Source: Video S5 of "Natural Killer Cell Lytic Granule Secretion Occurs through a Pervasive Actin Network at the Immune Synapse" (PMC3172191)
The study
The authors use high-resolution microscopy of human natural killer (NK) cells to examine how filamentous actin at the immunological synapse relates to the secretion of lytic granules.

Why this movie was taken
To view actin and degranulation together in a live cell. NK-92 cells (a human NK line) stably express mCherry-actin (red) and pHluorin-LAMP1 (green). pHluorin is a pH-sensitive GFP mutant that does not fluoresce at acidic pH, as inside lytic granules, and fluoresces at neutral pH, so it is used as a degranulation indicator; overlap with red can look yellow. In this experiment cells are activated on glass coated with antibodies to NKp30 and CD18, which stands in for a target cell, and no inhibitor is mentioned. Two-colour TIRF microscopy shows only about the first 100 nm next to the glass, so the view is the cell's contact face. Single merged panel, one cell. Filming starts 25 min after activation, 6 frames per minute; the printed clock counts from the start of the movie, 0 to about 7 min 9 s. No scale bar in the frames.

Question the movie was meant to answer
Where in the contact area do pHluorin signals appear over time, and what is the actin signal at those places?

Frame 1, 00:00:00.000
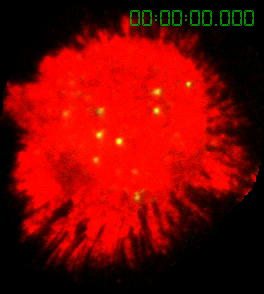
A natural killer cell kills by pressing an actin-rich synapse onto its target and fusing lytic granules, loaded with perforin and granzymes, with the membrane there. Here antibodies to the activating receptor NKp30 and to CD18, the β2-integrin chain of LFA-1, replace the target. LAMP1 sits in the granule membrane with its pHluorin quenched by the acidic lumen; when a fusion pore opens, the lumen neutralises and the tag lights up. The experiment asks whether granules need a large central clearing in the cortical actin, or can fuse where actin is still present.

At 25 minutes after activation the cell is fully spread and has probably already degranulated; in similar NK-92 cells exocytosis was seen from about 15 minutes [PMC5835143]. mCherry-actin covers nearly the whole contact face, with radial, filopodium-like bundles or retraction fibres at the margin, and no broad central void. About nine distinct pHluorin-LAMP1 spots, plus fainter ones, lie inside this footprint rather than among the peripheral spikes. Most sit within strong actin signal; one to the left of centre and one near the base of the lower spikes lie over locally weaker actin. The actin display is near saturation, so granule-sized gaps could be hidden. A single frame cannot date these fusions, and some spots may be LAMP1 lingering at the surface or in recycled, non-acidic vesicles.

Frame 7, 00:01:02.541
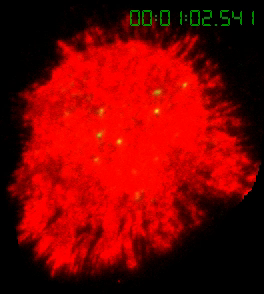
The synapse keeps remodelling its edge while its secretory region stays put. Within about half a minute the lower margin and the right-hand lobe advance, and actin-rich membrane fills spaces between the radial spikes, probably by Arp2/3-driven lamellipodial growth, while the lobe on the upper left withdraws. A focus shift between 0:12 and 0:42 exaggerates the filling, but the advance remains after focus recovers at about 0:52.

The pHluorin-LAMP1 spots hold their positions for the minute; only the one nearest the upper-right edge drifts slightly inward. This suggests tethered granule membrane or LAMP1 retained after fusion, rather than rapid spreading through the plasma membrane. All nine main spots dim, by roughly 20–60%, so a shared cause such as bleaching is more likely than separate reacidification.

One spot appears at 42 s in the right lower interior and is gone from that place ten seconds later. It is sharp while the neighbouring spots are blurred, so it may lie slightly deeper than they do. A passing non-acidic vesicle is therefore at least as likely as a brief fusion, and a faint spot later lies nearby. No broad central void opens. Finer actin mottling now shows beside some upper spots, but sharper focus and less saturation may have revealed it.

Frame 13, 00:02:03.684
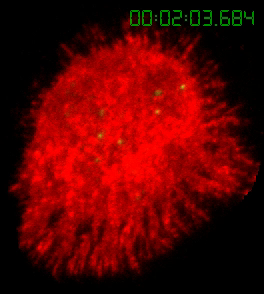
The synapse pulls in its upper-left edge while keeping its pHluorin-LAMP1 sites in place. The withdrawal is steady over the minute and leaves thin actin spikes outside a smoother margin, probably retraction fibres still held by the coated glass. The lower-left margin keeps the ground it gained in the first minute, while radial bundles with gaps between them show more clearly there, partly because the actin signal no longer saturates.

mCherry-actin dims smoothly across the whole contact while fine detail becomes sharper, which fits bleaching better than defocus or actin disassembly. With less saturation, a mottled network shows, strongest in a band from the centre toward the right. This qualifies my first note: several lasting LAMP1 spots, including the larger upper-right one and one left of centre, lie over locally weaker actin, but within the network and not in a broad clearing.

I see no convincing new fusion. The main spots barely move apart from a slight inward shift nearest the upper-right edge, and the faint lower-central ones fade. This again suggests retained LAMP1 after earlier fusions.

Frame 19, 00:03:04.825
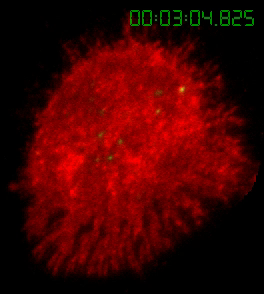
The NK cell now delivers new LAMP1 signal within its actin network: this is the best candidate degranulation so far. A pHluorin-LAMP1 spot emerges left of centre at about 2:44, beside an older faint one, and brightens in place through 3:04. Unlike the 42 s flash, it lasts over three frames. A granule fusing and neutralising is the likely cause, but the roughly 20 s rise is slow for simple pore opening, so a non-acidic LAMP1 vesicle settling toward the glass is possible. The site has moderate mCherry-actin between denser patches, with no broad clearing before or during the rise.

The spot nearest the upper-right edge also brightens by about a third after about 2:34 while its neighbours hold or fade, which argues against a general focus change and suggests added LAMP1 or closer apposition there.

The left flank of the cell, just above the lower radial bundles, starts to retract from about 2:34, while the lower bundles keep their reach. Actin goes on dimming cell-wide, as bleaching would produce. Its mottling blurs briefly near 2:44 and recovers by 3:04, so the network itself has not smoothed out.

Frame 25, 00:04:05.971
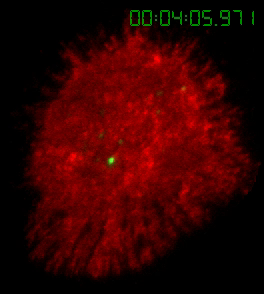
The NK cell now gives its clearest degranulation signal. The pHluorin-LAMP1 spot that appeared left of centre stays dim through 3:14, then jumps at least fivefold by 3:25, within one ten-second interval, while the other spots hold or fade. A sudden pore opening that neutralises the granule lumen fits better than slow approach to the glass. The bright spot sits about half a spot width from the dim one, while nearby spots hardly move. I therefore revise my last note: the earlier weak rise may have been a separate vesicle docked alongside, or a prelude, such as a partly neutral granule or a brief pore.

The spot stays bright and compact through 4:05, so much of the LAMP1 remains local and the lumen non-acidic; its faint halo may be glare or limited spreading.

mCherry-actin at the site is moderate to weak, beside denser patches, and no broad clearing opens. A granule-sized gap is possible, but the bright LAMP1 signal hides detail beneath it.

The spot nearest the upper-right edge dims again, so its brightening was temporary. The left flank above the lower bundles continues to draw in.

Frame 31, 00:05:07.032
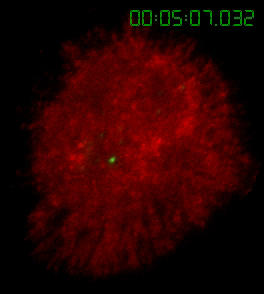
The NK cell keeps remodelling its actin while the newly delivered LAMP1 stays where it arrived. The spot that jumped in brightness at 3:25 holds its position and compact shape through 5:07, losing roughly 40% of its signal in this minute. LAMP1 is therefore probably confined in incompletely collapsed granule membrane or a local cluster. The older spots fade at least as fast, which makes bleaching the likeliest cause of the dimming, with slow escape or partial reacidification still possible.

mCherry-actin moves on a faster timescale. Patches in the right interior gather into a diagonal band by about 4:57, then separate into clumps ten seconds later, suggesting local assembly and rearrangement; in NK-92 synapses such local dynamics depend on Arp2/3 and myosin IIA [PMC5835143]. Actin around the bright spot now ranks among the weaker parts of the interior. It is weaker still around the larger of the two faint upper-right LAMP1 spots, but not around its lower neighbour. Each site remains within a thinned network, not a clearing.

A faint, diffuse pHluorin haze develops left of the bright spot from about 4:06, beside dense actin. It could be non-acidic vesicles nearing the glass or dispersed surface LAMP1; without a sharp onset, I would not call it degranulation.

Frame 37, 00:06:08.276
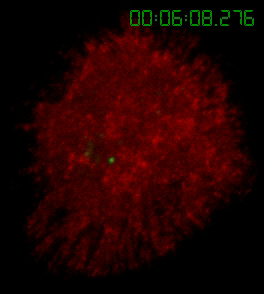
The NK cell keeps its last LAMP1 delivery in place while non-acidic LAMP1 gathers at a second site nearby. The bright spot holds its position and dims slowly, as expected for confined membrane that is bleaching, partly reacidifying or losing LAMP1. To its left, the diffuse pHluorin haze becomes a short, elongated cluster, most clearly from about 5:47. The bright spot and several older spots brighten in that same frame and the actin detail sharpens, so better focus helps define the cluster. The gradual rise still fits clustering surface LAMP1 or non-acidic vesicles settling toward the glass better than a single fusion. Its mCherry-actin is moderate, next to dense patches, with no clearing.

The actin network keeps turning over: the diagonal band re-forms nearer the cell centre by about 5:37, then appears as scattered clumps at 5:47. Sharper focus may account for part of that break-up. The surrounding network shows no consistent inward movement, so local assembly and disassembly explain the band better than bulk flow; no persistent retrograde flow was found in mature NK-92 synapses [PMC5835143]. The upper-left margin hardly moves, apart from a thin spike projecting from it. The lower bundles separate more clearly. The spot nearest the upper-right edge has become faint. I see no convincing new degranulation.

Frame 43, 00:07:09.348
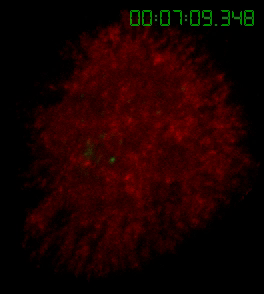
The NK cell ends the movie with its delivered LAMP1 still confined and its actin still turning over around it. The pHluorin-LAMP1 spot from 3:25 has kept its place for almost four minutes while dimming to about a quarter of its peak, which fits bleaching, slow loss or partial reacidification. The neighbouring cluster stays broad and faint, without a sharp onset, so it still looks like gathered surface LAMP1 or non-acidic vesicles. I see no new degranulation. The spot nearest the upper-right edge remains faint but steady.

mCherry-actin forms a brief diagonal band in the right interior near 6:28, then disperses within about ten seconds, another sign of fast local turnover. The thin spike on the upper-left margin is lost by about 6:49, while the retracted left flank above the lower bundles holds its position.

Across the movie, LAMP1 spots lie in actin that ranges from locally thin to dense: the 3:25 spot arrived in moderate actin that later thinned around it, whereas two lasting upper-right spots end in denser-than-typical network. The darkest actin gaps, in the lower right interior and between the lower bundles, hold no spots. Fusion therefore needed no broad clearing here, though granule-sized openings cannot be excluded.

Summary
An NK cell kills by fusing lytic granules with the membrane of an actin-rich synapse. When a fusion pore neutralises the granule lumen, pHluorin on LAMP1 lights up. This cell was already spread and carried about nine LAMP1 spots at 0:00, probably from earlier fusions. They stayed nearly fixed and faded over the movie. A one-frame flash at 0:42 was sharp while its neighbours were blurred, so it may have been a passing vesicle rather than a brief fusion. The clearest event came left of centre: a weak spot emerged from about 2:44, jumped at least fivefold by 3:25, and remained compact while dimming to about a quarter through 7:09. Beside it, a diffuse LAMP1 haze grew from about 4:06 into an elongated cluster, without the sharp onset expected of fusion. Meanwhile the actin kept remodelling: the upper-left lobe withdrew, mostly by 2:03, the lower margin and right lobe advanced in the first half-minute, the left flank drew in between about 2:34 and 4:06, and interior bands formed and dispersed within tens of seconds without net inward flow. The smooth cell-wide loss of mCherry-actin signal, with no loss of sharpness, is more likely bleaching than defocus or disassembly.

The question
The movie answers partly. LAMP1 signals appear at scattered sites inside the contact area, not among the peripheral spikes and not in one central pool. Actin is detectable around all of them, from dense to locally weak, and no broad clearing opens. The 0:00 frame shows this distribution, 2:03 shows the mottled network around the older spots, and 3:14–4:05 shows the clearest new event, in moderate to weak actin between denser patches. The darkest gaps hold no spots. The limits are near-saturated actin until about 1:00, later dimming, ten-second sampling and few new events. This TIRF movie cannot exclude granule-sized openings beneath a bright spot; super-resolution work places NK granule exocytosis in hypodense regions of a pervasive actin network [PMC5835143].

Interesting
1. LAMP1 stays compact for almost four minutes after 3:25. Granule membrane may collapse incompletely, or something may confine the LAMP1. NK granules are known to form partial as well as full fusion pores [PMC3494098], and in companion Video S3 a granule's LAMP1 signal also switches on between two frames and stays compact for about eight minutes. I am confident of the persistence, but not of the cause. Photobleaching recovery would test exchange; brief extracellular acidification would show whether the lumen stays open to the outside.

2. The new spot brightens in two steps, weakly at 2:44 and sharply by 3:25. A brief or narrow pore may precede full opening, but the shift of about half a spot width between the steps allows two separate vesicles. My confidence is low. Faster TIRF with a pH-insensitive granule label and a soluble cargo reporter could separate these.

3. LAMP1 spots hold their places while nearby actin patches form and disperse within tens of seconds. Sites may be anchored by something more stable than this actin, such as adhesions or membrane scaffolds. I am fairly sure of the contrast, but the anchor is a guess. Tracking spots with integrin or exocyst markers, with and without acute actin or myosin inhibition, would test it.

